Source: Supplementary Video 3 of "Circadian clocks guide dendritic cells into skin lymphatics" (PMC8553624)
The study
The authors add labelled, LPS-activated mouse bone-marrow-derived dendritic cells (BMDCs) to split mouse ear skin explants and follow them by confocal microscopy, testing whether time of day in the skin or in the cells affects their behaviour.

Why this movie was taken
Two BMDC groups were synchronised by a serum shock, used 24 h (CT24) or 36 h (CT36) afterwards, and placed together on one ear collected at ZT7 (7 h after lights on). The on-screen label shows CT36 in green and CT24 in red; the published caption says the reverse, so the colour assignment is in conflict. Blue is laminin, a basement membrane stain that is not specific for lymphatic vessels. The BMDC genotype is not stated for this movie. Single panel; the methods describe 30–40 µm deep 3D images every 100 s at 37 °C. The printed clock (h:min:s) runs from 00:00:00 to 00:48:20. Scale bar 100 µm.

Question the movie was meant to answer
In the same skin, do the two groups of BMDCs behave alike or differently in their movement and position over time?

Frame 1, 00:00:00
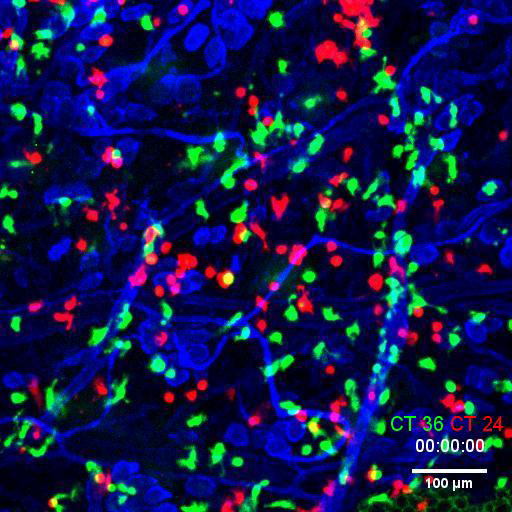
Mature dendritic cells are moving through the dermis of a mouse ear explant, among laminin-coated vessels and other laminin-wrapped structures. In other work, LPS-activated dendritic cells raise CCR7, follow CCL21 released by lymphatic endothelium, crawl amoeboidly by actomyosin contraction, and squeeze through gaps in the lymphatic basement membrane into the lumen. Here two populations with clocks set about 12 h apart share one skin, and so the same tissue cues. A consistent difference between them would point to the cells' own clocks, although dye effects or uneven seeding could mimic one. I use the on-screen names, CT36 and CT24, knowing the caption reverses them.

Both populations are already in the tissue and intermingled. Cells labelled CT36 line the broad vessel on the right in a dense chain, many elongated or with protrusions; cells labelled CT24 also touch vessels, but many lie in the interstitium, and more of them look round. Rounding may mean poor polarisation, a pause or reduced viability, and some CT24 cells do extend processes. The groups therefore start with unequal positions, which later frames must be judged against. Laminin cannot identify these vessels as lymphatic, and overlap in this view does not prove entry. One still frame says nothing about speed.

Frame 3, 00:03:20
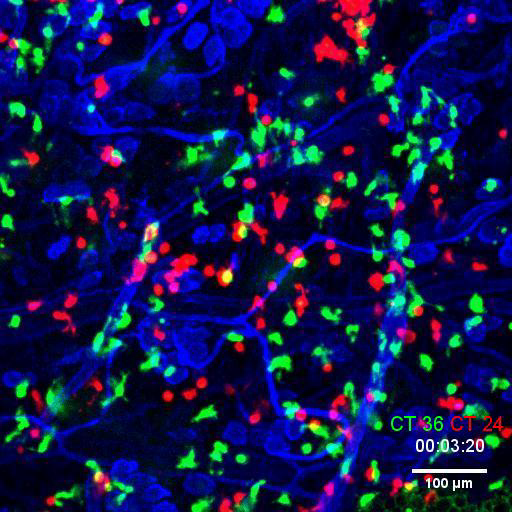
The two populations already differ in motility: many CT36 cells remodel their shape and relocate within 200 s, while most CT24 cells stay put. A round CT36 cell in the interstitium moves about 20 µm to the nearby narrow laminin-positive vessel, stopping against a CT24 cluster; that is about 6 µm/min and fits amoeboid crawling. Other CT36 cells bend and change their protrusions, and those along the broad right-hand vessel rearrange, with no clear common direction.

CT24 cells in the central trio and around the left vessel keep their places and round outlines. They are not uniformly inert: some change their processes, and one appears beside a CT36 cell near the central branch, probably from another depth.

Sharing the same tissue, the CT24 cells may be less polarised, confined or less viable; a clock effect is possible but unproven. Contact with laminin does not show entry, and three minutes is too short to show accumulation.

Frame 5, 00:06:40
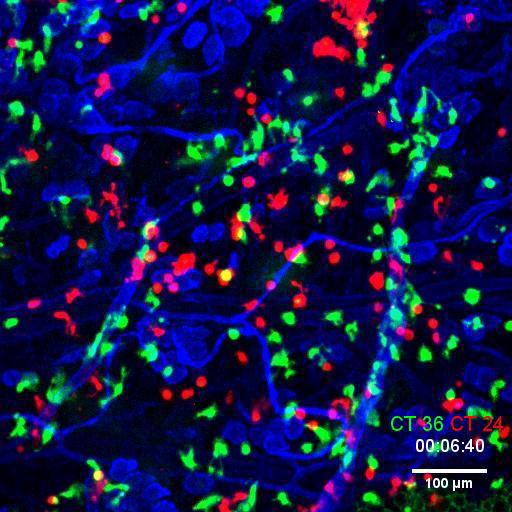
The motility gap persists, but it is one of proportion: some CT24 cells do crawl. One just below the fork of the central branch stretches and moves about 15 µm into the interstitium, about 4–5 µm/min. Another, on the narrow laminin-positive branch, elongates and creeps roughly 10 µm toward the fork. Two elongated CT24 profiles each resolve into two round bodies, probably overlapping cells separating, though fragmentation is possible. Most round CT24 cells around the central branch hold position, so the earlier picture of a mostly static group stands, with a motile minority.

CT36 cells change more widely. Near the upper vessel one elongates and shifts nearly 20 µm, while a compact group beside the upper right vessel strings out, as expected if actomyosin-driven cells squeeze past matrix. On the left vessel they draw out along its axis, which suggests contact guidance or confinement, but does not show that they are inside. Along the broad vessel they share no clear direction, yet they cover about a seventh more of its laminin than at 00:03:20, while slightly fewer lie just beside it. Cells flattening on the wall, or climbing onto it from the flank, would both do this.

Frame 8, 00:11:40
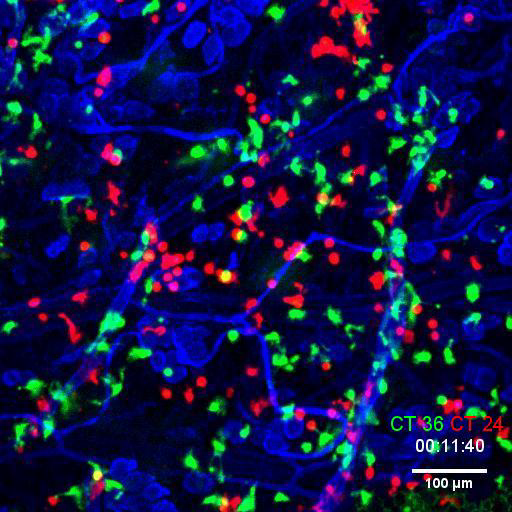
Some CT24 cells now show sustained crawling, so the difference between the groups still looks like one of proportion rather than an inability to move. The CT24 cell that left the fork of the central branch keeps going about 24 µm farther into the interstitium, near 5 µm/min and within the range of the CT36 movers. A smaller CT24 body apparently leaves the ragged group above the left vessel and approaches that vessel by about 40 µm, slowing at the end. A nearby CT24 clump loosens, while many round neighbours stay put.

CT36 cells alternate between stretching and contracting, consistent with amoeboid, actomyosin-driven migration. Strands drawn out along the left vessel gather into a compact mass by 00:10:00; contraction, convergence of several cells or a change in depth could explain this. Another CT36 cell elongates and moves about 20 µm along the flank of that vessel. The broad right-hand vessel keeps its CT36 chain without clear net gain, so that uneven distribution largely predates this interval.

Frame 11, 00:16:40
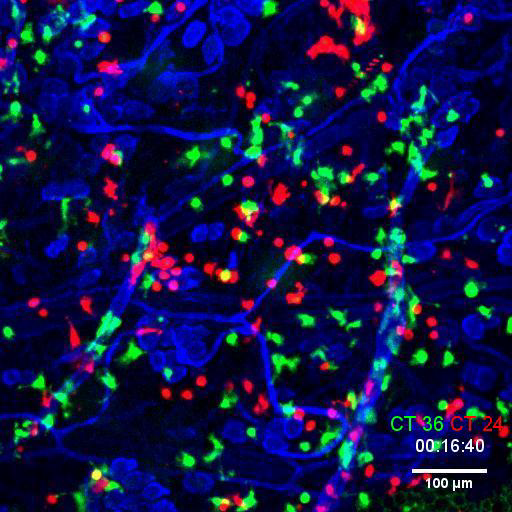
Cells in both groups keep cycling between extension and contraction, but CT36 cells do so more widely. On the left vessel, the compact CT36 mass draws out again along the vessel axis by 00:15:00 with little net advance. Its gathering was therefore reversible, as expected from repeated actomyosin contraction and extension under contact guidance, though strands from several overlapping cells could look the same. A flat CT36 cell beside that vessel broadens and changes its protrusions, again without travelling far.

The motile CT24 minority is persistent: a cell below the fork, apparently the earlier traveller, moves steadily about 20 µm farther, near 4 µm/min, toward a CT24 group beside the descending branch. Another shifts to touch the fork itself, so CT24 movement is not simply away from laminin. Near the broad right-hand vessel, a U-shaped CT24 cell straightens into a thin strand. Most round CT24 cells hold their places.

The broad vessel's CT36 chain reshapes without clear gain. Shape change is outpacing displacement in CT36 cells, so activity alone does not show directed migration or vessel entry.

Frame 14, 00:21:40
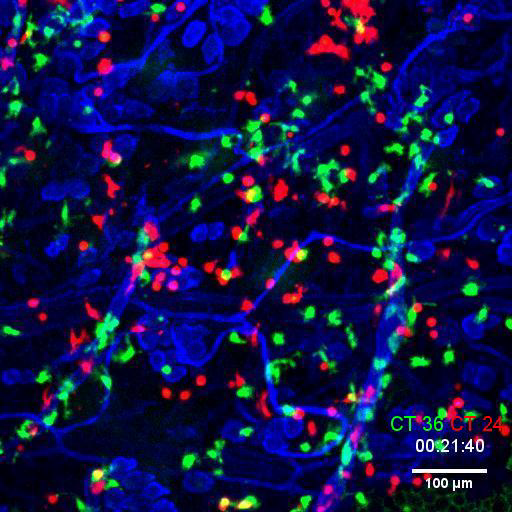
Both groups make new contact with laminin-coated vessels, although most CT36 activity is still reshaping. A branched CT36 cell beside the descending branch shifts about 10–15 µm to it. Its body settles against, and in this view overlaps, the branch, while a long process still reaches back into the interstitium. That fits a polarised crawler caught by adhesion or a local chemokine cue, but entry is not shown. On the broad vessel, a compact CT36 cell stretches into an oblique strand across the vessel by 00:20:00, perhaps squeezing through or along the wall. A CT36 cell in the interstitium moves about 15 µm, near 3 µm/min.

CT24 cells converge on the left vessel. Two elongated ones on its flank each creep about 10 µm closer, one branching, while a third lies across the wall, so some CT24 cells polarise and may respond to a cue there. Others remodel too: one beside the descending branch draws out parallel to it, and another separates as an elongated body from a mixed cluster. Most round CT24 cells, including the central trio, hold still. Neither group clearly accumulates on the broad vessel.

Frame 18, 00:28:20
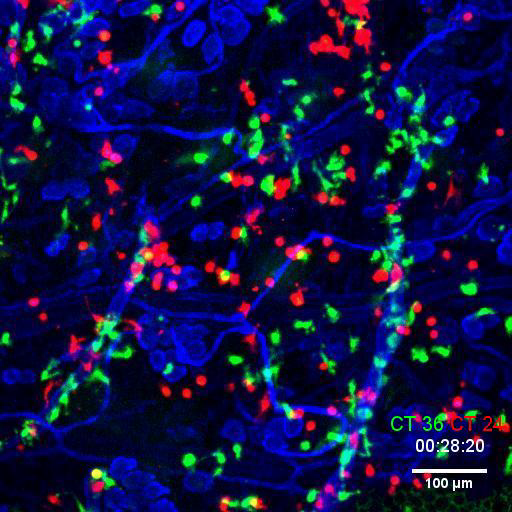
CT36 cells now visibly travel onto the broad right-hand vessel, and their coverage of it rises by nearly a fifth. One beside its upper part leaves an adjoining CT24 cell and travels about 28 µm onto the vessel by 00:26:40, near 5–6 µm/min, while its round CT24 neighbour hardly moves. Cells meeting the same local cues thus respond differently, though one pair cannot separate clock timing from viability or labelling. Lower down, a bare stretch of vessel fills with CT36 bodies between 00:26:40 and 00:28:20; cells crawling along the vessel or rising from another depth could explain this.

The branched CT36 cell at the descending branch has withdrawn its trailing process and lies compactly on the laminin, as expected if rear contraction completes its relocation. Entry remains unproven.

A mixed doublet near the centre separates: the CT36 cell crawls about 20 µm to a CT24 clump, and its CT24 partner apparently moves a similar distance the other way. At the left vessel, one of the approaching CT24 cells now presses against the CT36 mass on the wall with a long process trailing behind, as a polarised cell would; another extends an arc toward the vessel. Most round CT24 cells, including the central trio, stay still.

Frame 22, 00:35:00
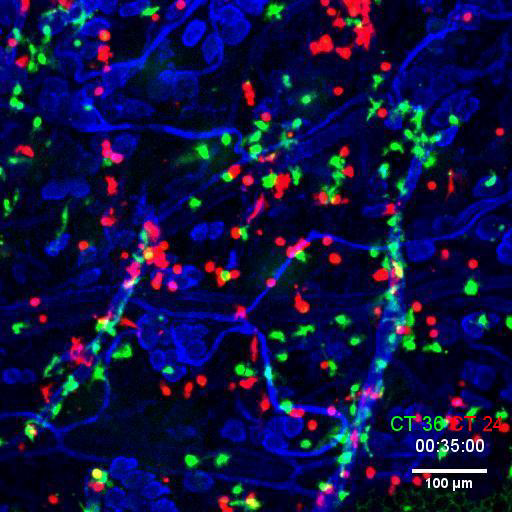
CT36 cells close a bare stretch of the left vessel. The gap between the CT24 cluster at its upper end and the CT36 mass farther down shrinks from about 45 to 10 µm, as a thin strand extends up from the mass and CT36 material reaches down from the cluster. Cells confined along the wall or inside it could do this; which is unresolved. CT24 cells also cover about a quarter more of this vessel, mainly as branched and elongated cells beside the mass settle onto it.

CT36 cells also approach the broad right-hand vessel. Two on its outer side move together: the nearer barely moves until 00:31:40, then crawls about 20 µm, near 6 µm/min, to a CT24 doublet at the vessel edge, and its neighbour follows by about 10 µm. On the opposite side, an interstitial CT36 cell stretches and moves about 15 µm the same way. Approach from both flanks fits a local attractant such as CCL21, though random crawling by a few cells could look alike. Another CT36 cell apparently leaves the descending branch, so contact with laminin can be temporary.

CT24 cells below the fork and above the central branch become spindles, and the middle cell of the static trio briefly shifts, then elongates. Roundness therefore need not mean death, although most round CT24 cells remain still.

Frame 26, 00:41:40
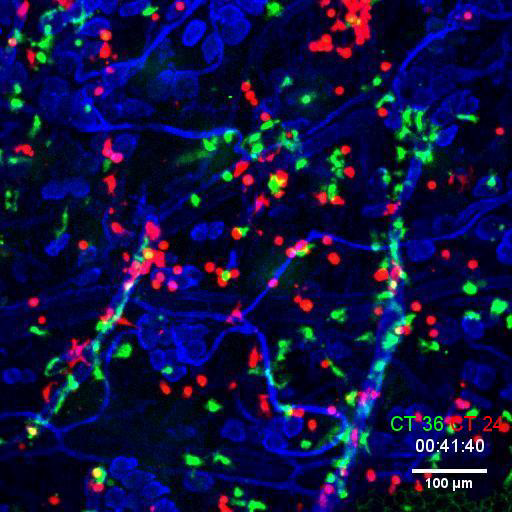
CT36 recruitment to the broad right-hand vessel continues. The CT36 cells that had approached its outer edge now extend alongside the CT24 doublet, then shift roughly 20 µm inward to form a compact mass overlapping the laminin by 00:40:00, while the doublet barely moves. Contracting the rear after the front anchors would produce this, but entry, as opposed to crawling over the wall, remains unresolved. On the opposite side, an interstitial CT36 cell advances about 14 µm toward the vessel. On the left vessel, the CT36 strand becomes a nearly continuous thread up to the CT24 cluster, which itself hardly advances.

This bias is not universal: a CT36 cell beside the descending branch leaves for the interstitium, covering about 60 µm (near 9 µm/min), and another beside the upper broad vessel stretches outward. Attraction is therefore probably local or intermittent.

The CT24 spindle below the fork slides about 14 µm along the descending branch, then stops. The one above the central branch shortens, and the trio's middle cell rounds again. CT24 cells can thus polarise reversibly, yet most remain in place.

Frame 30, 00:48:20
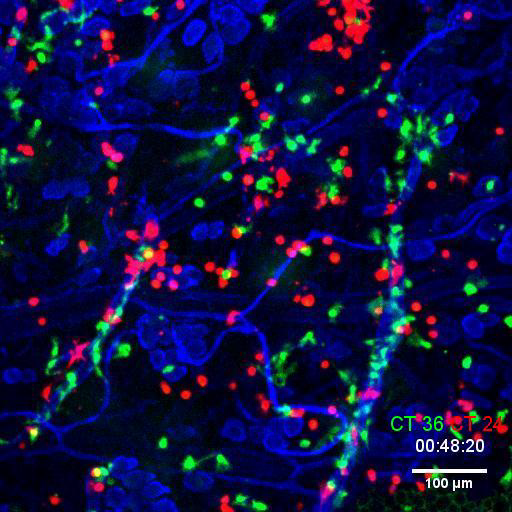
CT36 cells end the movie still feeding toward the broad vessel and spreading along it. The interstitial CT36 cell on its inner side moves about 11 µm and its tip meets the wall; one on the outer side advances roughly 12 µm, pointing at it. The compact CT36 mass loosens as bodies fill more of the laminin-positive stretch below, suggesting redistribution along the vessel. Crawling inside it is possible but unproven.

Other routes persist. A CT36 cell pulls about 15 µm from a CT24 partner that barely moves. The CT36 cell lying on the descending branch loses its hold as a thin CT36 ring spreads beside it, probably the same cell moulding itself round a rounded structure. The fast interstitial crawler goes more than 80 µm farther, nearly 50 µm of it in one burst of 100 s.

CT24 cells mostly hold position. One process by the left vessel retracts, while a branched cell keeps its protrusions without travelling.

Over 48 minutes, CT36 is the more motile group and gains more on the broad vessel: its share of signal there doubles, against a rise of about 40% for CT24. On the left vessel CT24 gains at least as much as CT36. A cell-intrinsic clock effect is plausible, but the starting imbalance, possible viability differences and conflicting labels leave its cause and direction unsettled.

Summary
Activated dendritic cells crawl through dermis by repeatedly extending and contracting. In other work, actomyosin drives this crawling, and CCL21 from lymphatic endothelium guides the cells to vessels (PMC11294460), which they enter through a thin, gapped basement membrane (PMC8161367). Here two populations with clocks set about 12 h apart share one ear. At 00:00:00 both are already in the tissue, with cells labelled CT36 lining the broad vessel.

From 00:03:20 many CT36 cells reshape and some crawl at about 3–6 µm/min, while most CT24 cells stay round and in place. A CT24 minority crawls at 4–5 µm/min between 00:06:40 and 00:16:40. CT36 coverage of the broad vessel rises by 00:06:40, levels off to about 00:21:40, then climbs to the end as cells arrive from both flanks and the tissue beside the vessel empties. On the left vessel, both groups gather: CT24 cells cluster at its upper end and join lower down from about 00:16:40, and a CT36 thread almost bridges its bare stretch by 00:35:00. Some CT36 cells leave vessels; one crosses about 140 µm of interstitium after 00:35:00. Entry into a lumen is never resolved.

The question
The two groups behave differently, but the movie answers only partly. CT36 cells change shape and position more: over ten minutes, trackable cells move a median of about 5 µm, against 2 µm for CT24, and about 25% against 11% move more than 10 µm. CT36 also gains more on the broad vessel, where its share of all CT36 signal doubles from about 8 to 16%, against 5 to 7% for CT24. On the left vessel the difference disappears: CT36 goes from 4.5 to 7% and CT24 from 4 to 8%. The round CT24 trio below the left part of the tissue moves little from start to end, but some CT24 cells crawl as fast as typical CT36 movers. The difference is therefore one of proportion and depends on the vessel. One shared skin argues against tissue time as the cause, but starting position, dye effects, viability and unequal seeding remain. CT24 cells hold position about as much as the dendritic cells in the companion ZT19 movie, so their stillness alone does not show damage. Because label and caption conflict, the movie cannot say which clock time is the more motile.

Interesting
CT36 cells end about six times denser on the broad vessel than in the field as a whole, and four to five times denser on the left one, but not enriched on the narrow branches. This could reflect lymphatic versus blood vessel identity. I am fairly sure of the pattern and unsure of its cause. LYVE-1, CD31 and CCL21 staining with optical sections would test it and show any entry.

CT24 cells converge on the left vessel: a clump at its upper end loosens and settles against it, and elongated cells join farther down, but the upper cluster advances only about 20 µm while a CT36 thread forms alongside. These CT24 cells may sense a local cue yet be slower to advance or enter. I am fairly sure of the gathering, less of its cause. Three-dimensional tracking, with CCR7 or CCL21 blockade, would test this.

A CT36 cell stays round and fixed within one small CT24 cluster, right of the left vessel, throughout, despite its group's motility. CT24 signal at the same spot starts equally bright and falls by about half. Adhesion, engulfment of a dying neighbour or a CT24 cell shifting in depth could explain it; I am unsure which. Viability dyes, membrane markers and higher-resolution stacks, with dyes swapped, would distinguish them.

